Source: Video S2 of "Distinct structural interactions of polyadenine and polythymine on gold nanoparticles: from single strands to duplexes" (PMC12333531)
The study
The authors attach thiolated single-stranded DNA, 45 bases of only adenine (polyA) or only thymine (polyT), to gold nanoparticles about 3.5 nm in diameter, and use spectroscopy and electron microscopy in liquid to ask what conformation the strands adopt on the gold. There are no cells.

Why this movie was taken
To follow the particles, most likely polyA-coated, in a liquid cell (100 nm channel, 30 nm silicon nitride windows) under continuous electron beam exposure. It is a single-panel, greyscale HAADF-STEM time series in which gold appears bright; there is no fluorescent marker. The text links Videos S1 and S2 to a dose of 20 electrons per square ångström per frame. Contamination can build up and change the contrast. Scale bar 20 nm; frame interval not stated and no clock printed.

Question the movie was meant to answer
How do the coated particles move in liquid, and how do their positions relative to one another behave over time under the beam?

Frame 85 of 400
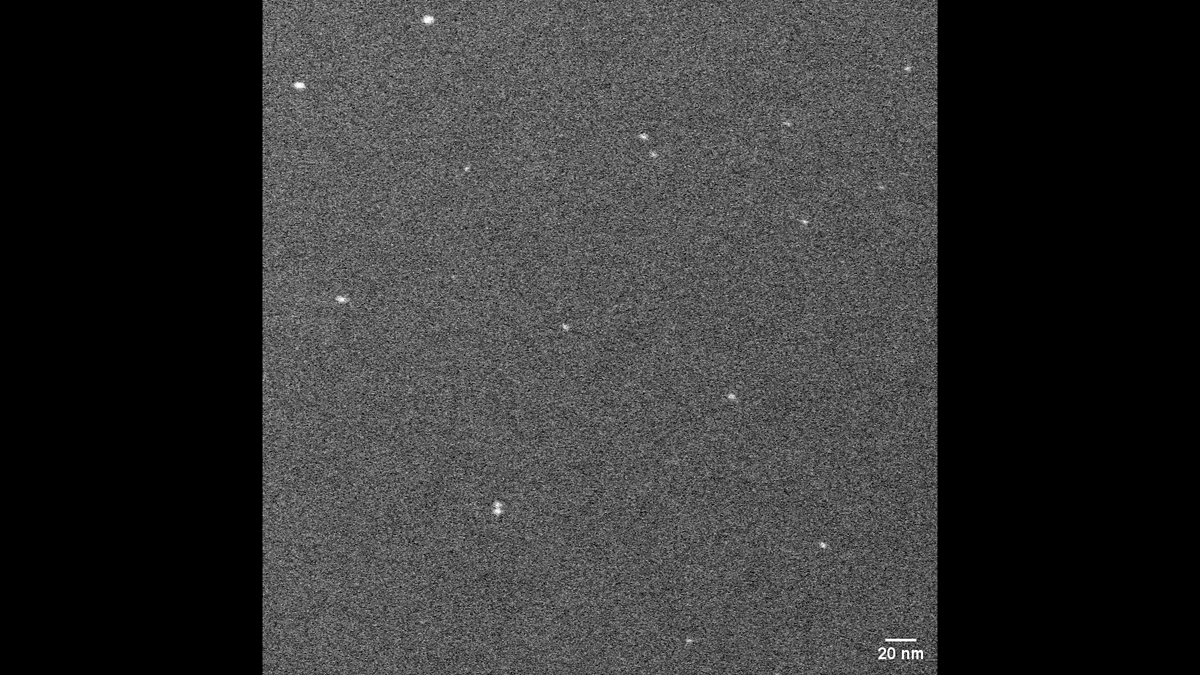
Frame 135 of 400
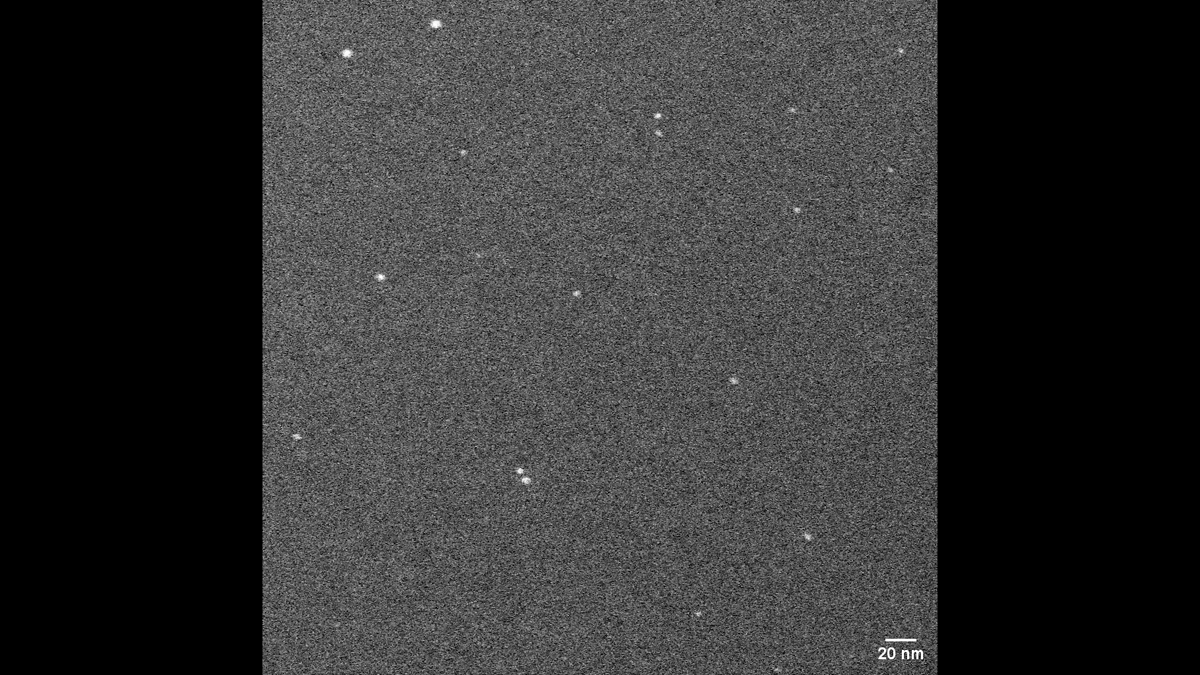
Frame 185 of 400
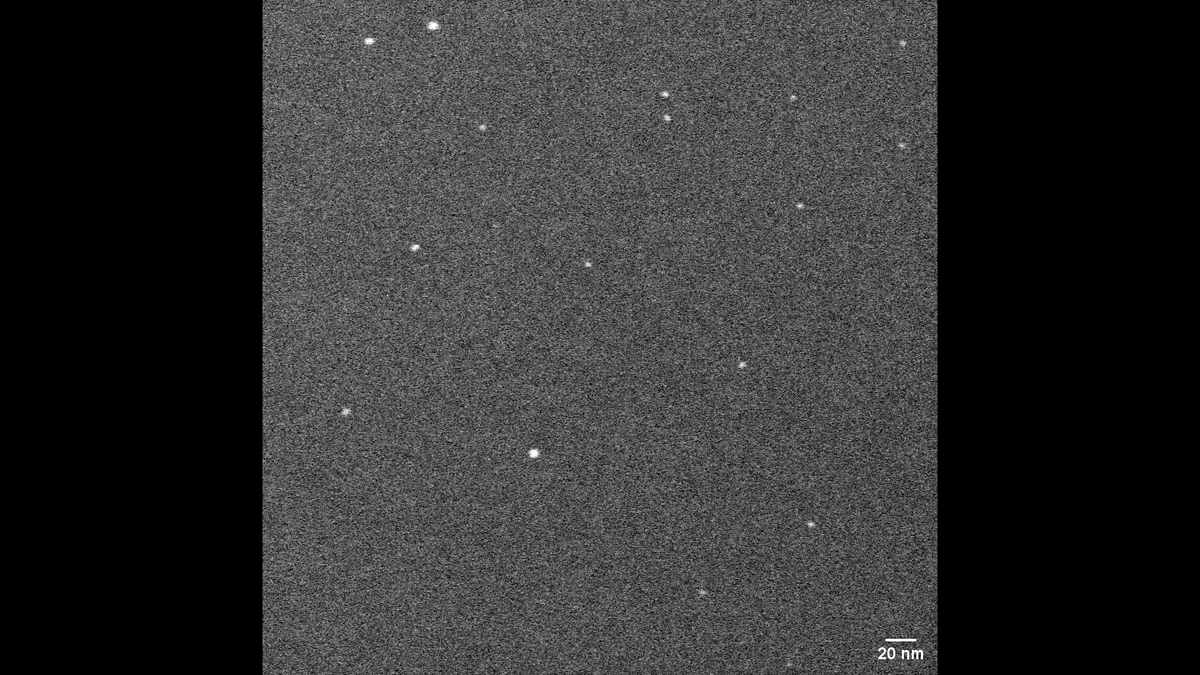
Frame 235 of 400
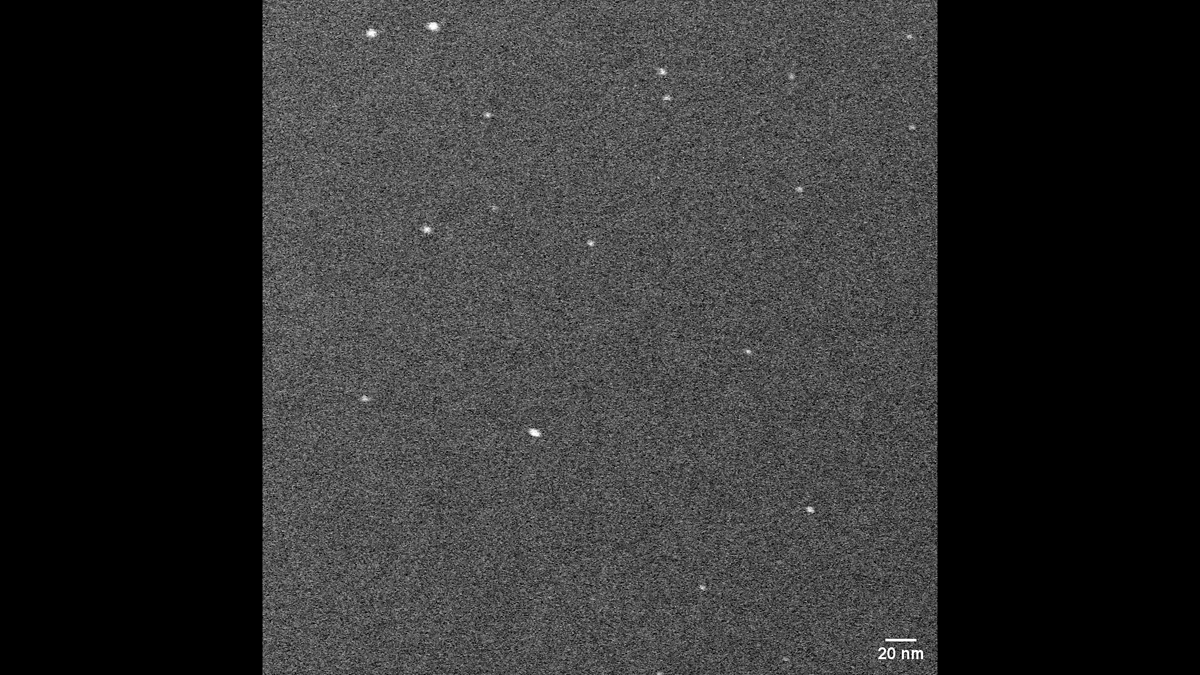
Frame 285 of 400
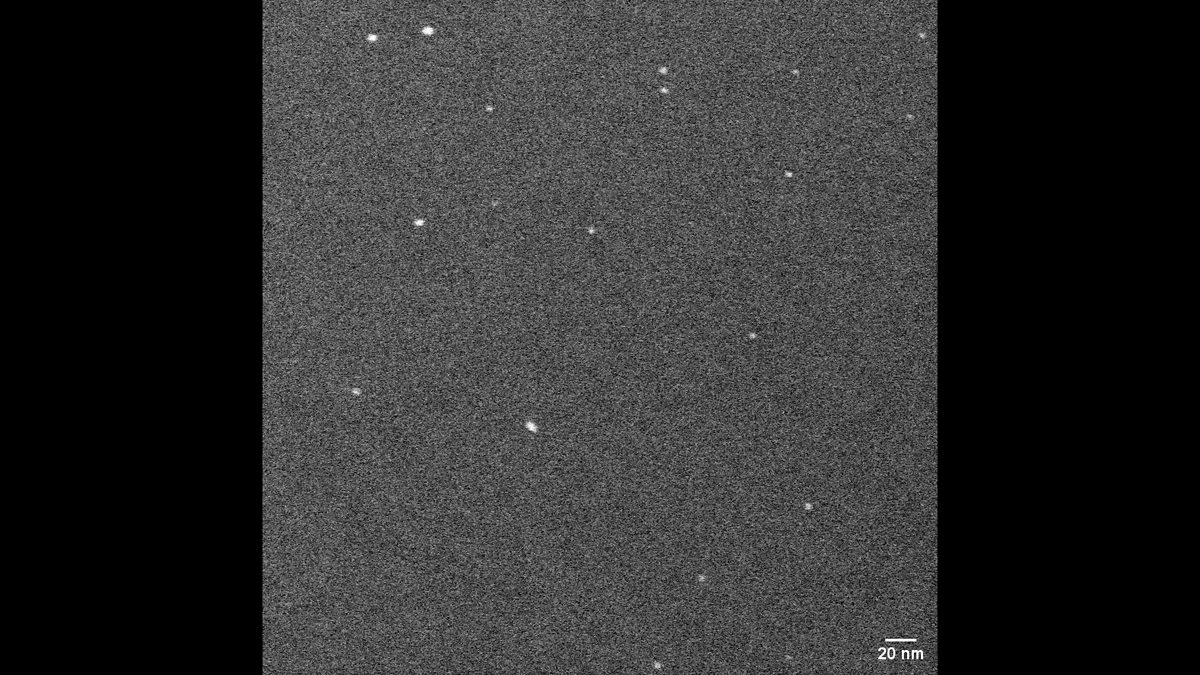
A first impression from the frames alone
The first contact is reversible, but the second lasts. Seen: the two cores merge around frames 77-79, stay near 4-6 nm, reopen to 7-9 nm by frames 118-135, join again by frame 143 and show no gap for about 250 frames. The same two particles therefore change from releasing to holding. Inference: the shells may lose repulsion through beam damage, charge loss or strand displacement between contacts, or only the second encounter reached gold contact. Tipping in depth could mimic the first merger, but would not easily explain the lasting second one. That two-stage behaviour suggests sticking depends on accumulated dose or contact history, not on distance alone.

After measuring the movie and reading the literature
Gold pair closes, reopens, then stays joined
In one pair of DNA-coated gold particles under the electron beam, the two appear to meet, move apart again, and about 20-35 seconds later join for the rest of the recording, but because the picture is flat the first 'touch' may only have been one particle passing over the other.

The claim concerns one pair of DNA-coated gold particles, the only pair (1 of 1) that reaches contact in three movies. Tests that would settle it, tilt or focus series and a dose or beam-off series, do not exist here.

The observation holds. The file stores each image twice and ends with a misplaced image, so there are 200 images at about one per second. The centres sit 7-10 nm apart at first, close to about 3.2 nm at frame 77, spring to 6 nm, stay at 3.8-4.2 nm in frames 87-95, and reopen to 6-9 nm in frames 105-139. They close by frame 143, and in 126 of 126 images from frame 147 stay at or below 4.03 nm. The images agree by eye.

The hold is physical. Separation then fluctuates by 0.3 nm while an open neighbouring pair fluctuates by 1.2 nm, and motion along the pair axis falls from about equal to sideways motion to one fifth of it. The object stays elongated, so it is joined but not shown to have fully coalesced.

The first 'contact' is weaker. A rigid 8.5-9.7 nm pair merely tipping is disfavoured: its spacing would change by 0.3-0.6 nm per image when open, against 1.15 nm measured. The particles therefore seem to move independently at that stage. They may still have passed at different depths, as the 3.2 nm minimum, at or below a core diameter, suggests. Against that, frames 87-95 match the later docked spacing. I cannot choose firmly. The episode falls within a burst of motion across the field.

The proposed cause, stickiness rising with dose or contact history, is untested. Dose, time and history are one variable in one pair. The chance of such a hold at an unchanged escape rate ranges from 0.0003 to 0.10 by how exits are counted. The upper pair received the same dose, reached 9 nm and did not join.

The paper already has the outcome. My tracks match Fig. 3b, the 50 electrons per square ångström series, so the background's dose assignment is probably wrong. The authors report shrinking distance and fusion, and suggest beam damage. Fig. 3b contains the reopening as a small fork, unmentioned in the passages read; Figs 2, 5, S6 and S7 do not show it. The lower-dose movie shows this pair already closing from 19 to 8 nm, at odds with 'stable units'.

Loose approach then lasting contact is known for citrate gold, and overlap and beam fusion for 5 nm gold. What is left is a modest new case: an apparent release before joining, in one DNA-coated pair and one projection.

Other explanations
1. Tipping of a rigid 8.5-9.7 nm pair caused the first closing (about 10%). Tested now. AGAINST: in the reopened phase the separation changes by 1.15 nm per image; simulated rigid rods give 0.34-0.56, and at most 0.0002 of runs reach the observed value; axial/sideways motion is 1.29 against about 0.56 expected. FOR: such rods do close and reopen in 2-18% of runs; the ratio at frames 1-65 (0.55) fits a rod, so the pair may have been linked earlier; the docked pair itself seems to tip (dips to 2.5-3 nm). A flexible link is not excluded.
2. Unlinked overlap in depth: particles pass at different heights (about 35%, inside the leading reading). FOR: 100 nm channel, minimum of 3.2 nm or less. AGAINST: five consecutive images at docked spacing. No test in these data.
3. First contact was gold-to-gold and broke (about 10%). FOR: equal spacing at 87-95 and late. AGAINST: 3.2 nm or less at frame 77; bare gold contacts normally do not release (established knowledge).
4. Dose stripped the shells, so stickiness rose between encounters (about 35% as contributing cause, compatible with others). FOR: the authors' high-dose condition; persistence statistics. AGAINST: no dose or beam-off control; the upper pair gets the same dose, reaches 9 nm and does not join; the same pair was already closing in the lower-dose movie.
5. The hold only reflects a calmer field (under 5%). REJECTED at 147-199. Mobility does fall later (0.50 nm at 301-397), so the late quietness alone proves little.
6. Duplicate or spliced frames, drift, fading of one particle (under 3%). REJECTED.

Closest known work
Nearest opened: PMC5788991 (passages): citrate gold pairs in a liquid cell approach slowly with Brownian fluctuation, then jump irreversibly to contact at about 0.7 nm gap, expelling ligands. Same: loose fluctuating stage then lasting contact. Left as new: DNA shells, and an apparent closing followed by reopening to 6-9 nm before the same pair joins (1 pair).
PMC12333531 (source, opened): same pair; reports fusion and beam cause; not the release.
PMC3502471 (opened, passages): 5 nm gold in a wet cell; fusion under the beam, and overlapping particles in different planes moving apart. Both ingredients, including the depth rival, but not in sequence for one pair, no DNA.
PMC11656691 (opened, passages): irradiated gold pairs show attraction, repulsion, and attraction then repulsion. Reversible spacing, but opposite order and over minutes.
PMC9307684 (opened, passages): Pt and Pd coalescence governed by ligand binding.
PMC5983364 (abstract only): transient DNA-mediated binding and unbinding of 55 nm gold pairs, read optically.
Not read, from a reference list or memory: Anand 2016, Bae 2020, Chen 2013.

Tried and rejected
Separating dose from contact history: impossible with one pair. A second touching pair in three movies: none. Field-wide calming as the cause of the hold: rejected at 147-199 by neighbour jitter. Rigid tipping: simulated and disfavoured by axial step size. Summed brightness as a depth test: uninformative, as HAADF brightness adds either way. Second moments at frames 77-79: n = 2, noisy, lower than the fit. Fits below about 2.5 nm: not trusted. Azimuth is ambiguous by 180 degrees after merging, so angles were folded.

